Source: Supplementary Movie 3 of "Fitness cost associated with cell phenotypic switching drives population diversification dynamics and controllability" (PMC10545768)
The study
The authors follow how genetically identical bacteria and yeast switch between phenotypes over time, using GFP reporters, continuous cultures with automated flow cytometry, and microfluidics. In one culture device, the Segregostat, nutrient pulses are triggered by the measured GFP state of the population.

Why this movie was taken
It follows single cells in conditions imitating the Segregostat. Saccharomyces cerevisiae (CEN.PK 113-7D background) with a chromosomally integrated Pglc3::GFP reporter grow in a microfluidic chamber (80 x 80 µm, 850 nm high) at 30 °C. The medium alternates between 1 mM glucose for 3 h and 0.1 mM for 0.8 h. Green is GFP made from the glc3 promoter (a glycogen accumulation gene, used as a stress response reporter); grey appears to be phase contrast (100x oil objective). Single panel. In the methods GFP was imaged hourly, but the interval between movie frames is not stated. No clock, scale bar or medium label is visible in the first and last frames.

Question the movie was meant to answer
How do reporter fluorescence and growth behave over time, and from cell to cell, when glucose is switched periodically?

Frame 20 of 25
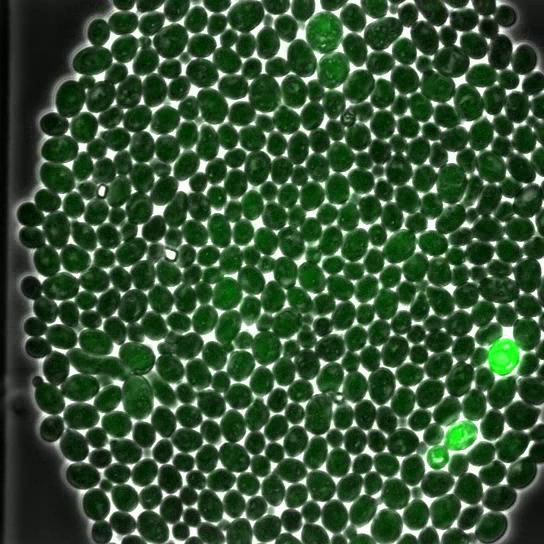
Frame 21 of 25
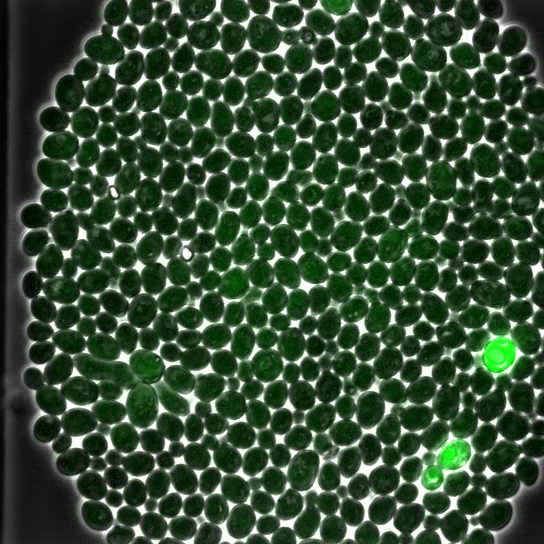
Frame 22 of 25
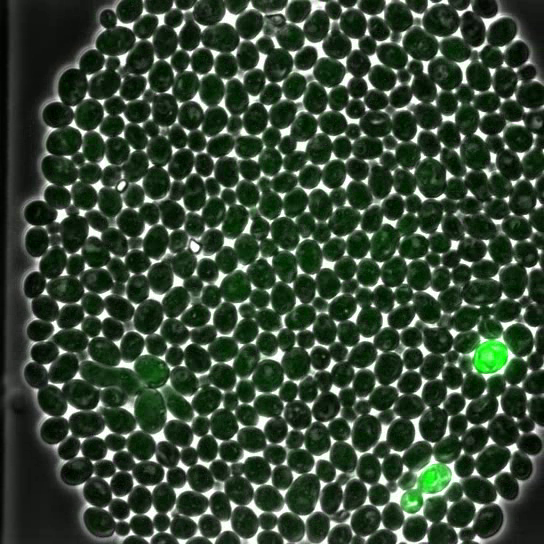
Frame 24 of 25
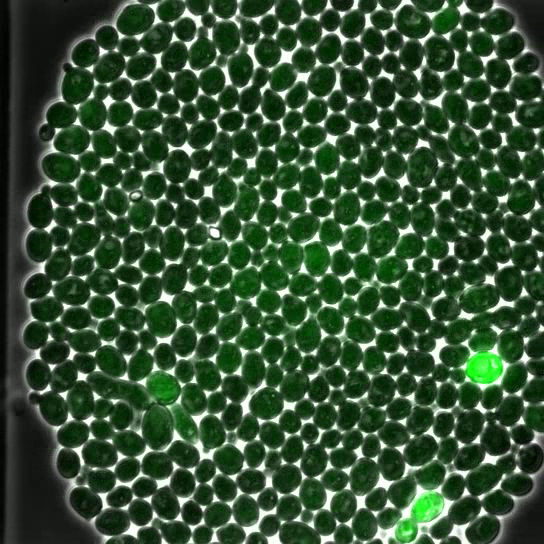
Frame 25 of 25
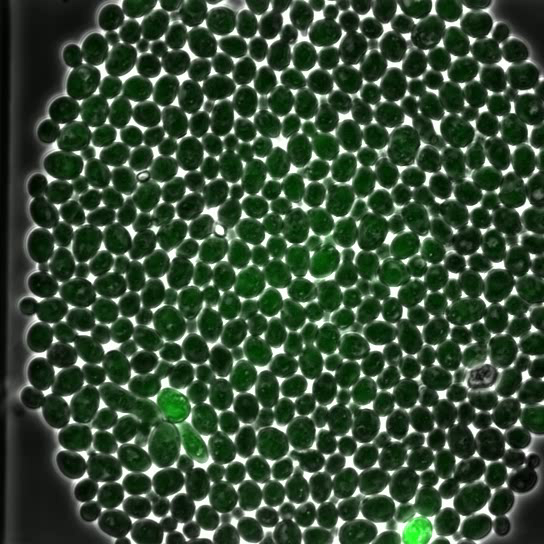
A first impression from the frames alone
The highest Pglc3 expresser loses nearly all GFP and collapses into a ghost within one frame. The cell reaches the display limit by about frame 9 and stays there without evident buds. A large, round, phase-light body, probably the vacuole, occupies much of it from mid-movie. In frame 25 it is a shrunken, granular, almost GFP-free remnant while dim neighbours look intact. Abrupt membrane rupture fits better than promoter shutoff. It dies about two frames after the sixth rise began, so a downshift or refeeding shock might have been the final trigger. The high state could be a marker of terminal decline, a harmful cost, or coincidence; one death cannot decide.

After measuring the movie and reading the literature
One very bright, non-dividing yeast cell lyses
The brightest stress-reporter cell in one yeast colony loses all its GFP and becomes a shrunken ghost between the last two hourly frames, which looks like ordinary cell lysis; only one of the two very bright cells died, and a cell without GFP lysed in another movie, so brightness is not shown to predict death.

What cannot be answered comes first. Whether high reporter expression predicts death needs many tracked deaths, ages and a membrane dye. None is available; my automatic ghost search failed its own positive control. Only three deaths were followed in the movies opened, and they do not agree: one top expresser, one moderately green cell and one GFP-negative cell.

The event itself is real, in one cell. The brightest cell of the colony reaches the display limit by about frame 9, and shows no bud in the 15 frames viewed. From frame 24 to 25 its green excess drops from 188 to 5.5, below that of living neighbours at about 20. The outline shrinks by roughly a third, measured with different masks, and its interior turns granular. The green channel did not fail, because the sister cell stays bright. Colony rearrangement makes registration poor (0.28), so identity rests on position in a packed colony with no hole.

Frames are hourly: the colony pulses match Fig. 4d and the Methods. A non-dividing cell cannot clear stable GFP in an hour by switching off its promoter, so lysis is the best reading. Sudden shrinkage with loss of content is the known look of membrane breach in yeast (PMC6230929). Rupture was not tested with a dye.

The cause is open. A medium shift is a poor trigger. In Fig. 4d the last low-glucose window is near 20-21 h and death comes at 23-24 h; the earlier shifts were survived; and two cells lyse in constant 1 mM glucose. Brightness as a killer is also weak: one of the two very bright cells survives to the end, and none of about eight bright cells in constant 0.1 mM glucose is seen to lyse in the nine frames viewed. In its favour, two of the three followed deaths were above their colony median, too few to weigh. My best guess is an old or damaged arrested cell in which high Pglc3 accompanies decline, as Tsl1 marks older, slower cells (PMC3348152); age was not measured. Chance remains a serious rival.

The source paper says switched cells stop growing. I found no death in the passages, Methods, Fig. 4 or Supplementary Fig. 4 examined. Its traces use cells tracked to the end, which may leave out cells like this one. What remains new is one lysis of a top expresser under glucose cycling, a new case of a known kind.

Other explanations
1. Background death that happened to strike a bright cell: about 30%. For: of 3 followed deaths, 1 was the top expresser, 1 moderate (above the median) and 1 GFP-negative. Against: the dead cell was the single brightest of over 400.
2. High Pglc3 state or GFP load kills: about 8%. Against: 1 of 2 very bright cells survives to frame 25; none of about 8 bright cells in Movie 1 is seen to lyse; the GFP-negative death. For: 2 of 3 followed deaths were above the colony median, too few for a test.
3. Downshift or refeeding shock: about 7%. Against: by Fig. 4d shading the last 0.1 mM window is at about 20-21 h and death is at 23-24 h, 2-3 h later; the earlier shifts in the movie were survived; Movie 2 deaths occur with no shift. The window is read off a plot; the medium is not marked in the movie.
4. Phototoxicity: about 5%. Hourly GFP, 2% lamp, 500 ms; no dose control.
5. Another cell's ghost after the bright cell left (about 3% that identity is wrong): poor registration is for it, confluent position against.
6. Promoter shut-off or channel failure: under 1%.
Rivals 1-4 share the cause of death; 5-6 concern whether it was lysis at all.

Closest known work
Nearest: PMC6230929 (opened): light-killed yeast show a sudden volume decrease and expulsion of content on membrane breach. Same appearance; there the cause is strong two-photon light.
PMC10990491 (opened): yeast burst or turn opaque under periodic glucose and osmotic stress, mostly within minutes of an osmotic shift. Death under periodic media is known; here there is no sorbitol and death is hours after a shift.
PMC3348152 (opened): Tsl1-high yeast tend to be older, slow-growing and better at surviving heat. Same link of stress reporter with slow growth and age; points towards protection under stress, not death.
PMC6241136 (opened): cAMP/Msn2/4 control of slow, Tsl1-high state; petites and DNA damage can mimic it.
PMC3493551 (not opened; search hit): reporters through yeast lifespan.
Left as new: only that one top Pglc3::GFP cell lysed during glucose cycling. No general rule.

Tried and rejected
Automatic ghost detector: many false hits on ordinary cells in Movie 2, and it missed the known frame-25 ghost, so it failed its positive control; no death rate or absence is claimed from it. A dark GFP-poor cell in main frame 4 (19.5 against 34 around it) could not be followed to frames 3 or 5 and is not counted. Phase-bright specks in main frames 12-25 cannot be told from debris. Phase segmentation of the ghost failed in a check and was redone with another mask in a check. Not possible with these files: hazard against prior GFP, replicative age, PI, vacuole marker, images between the hourly frames.

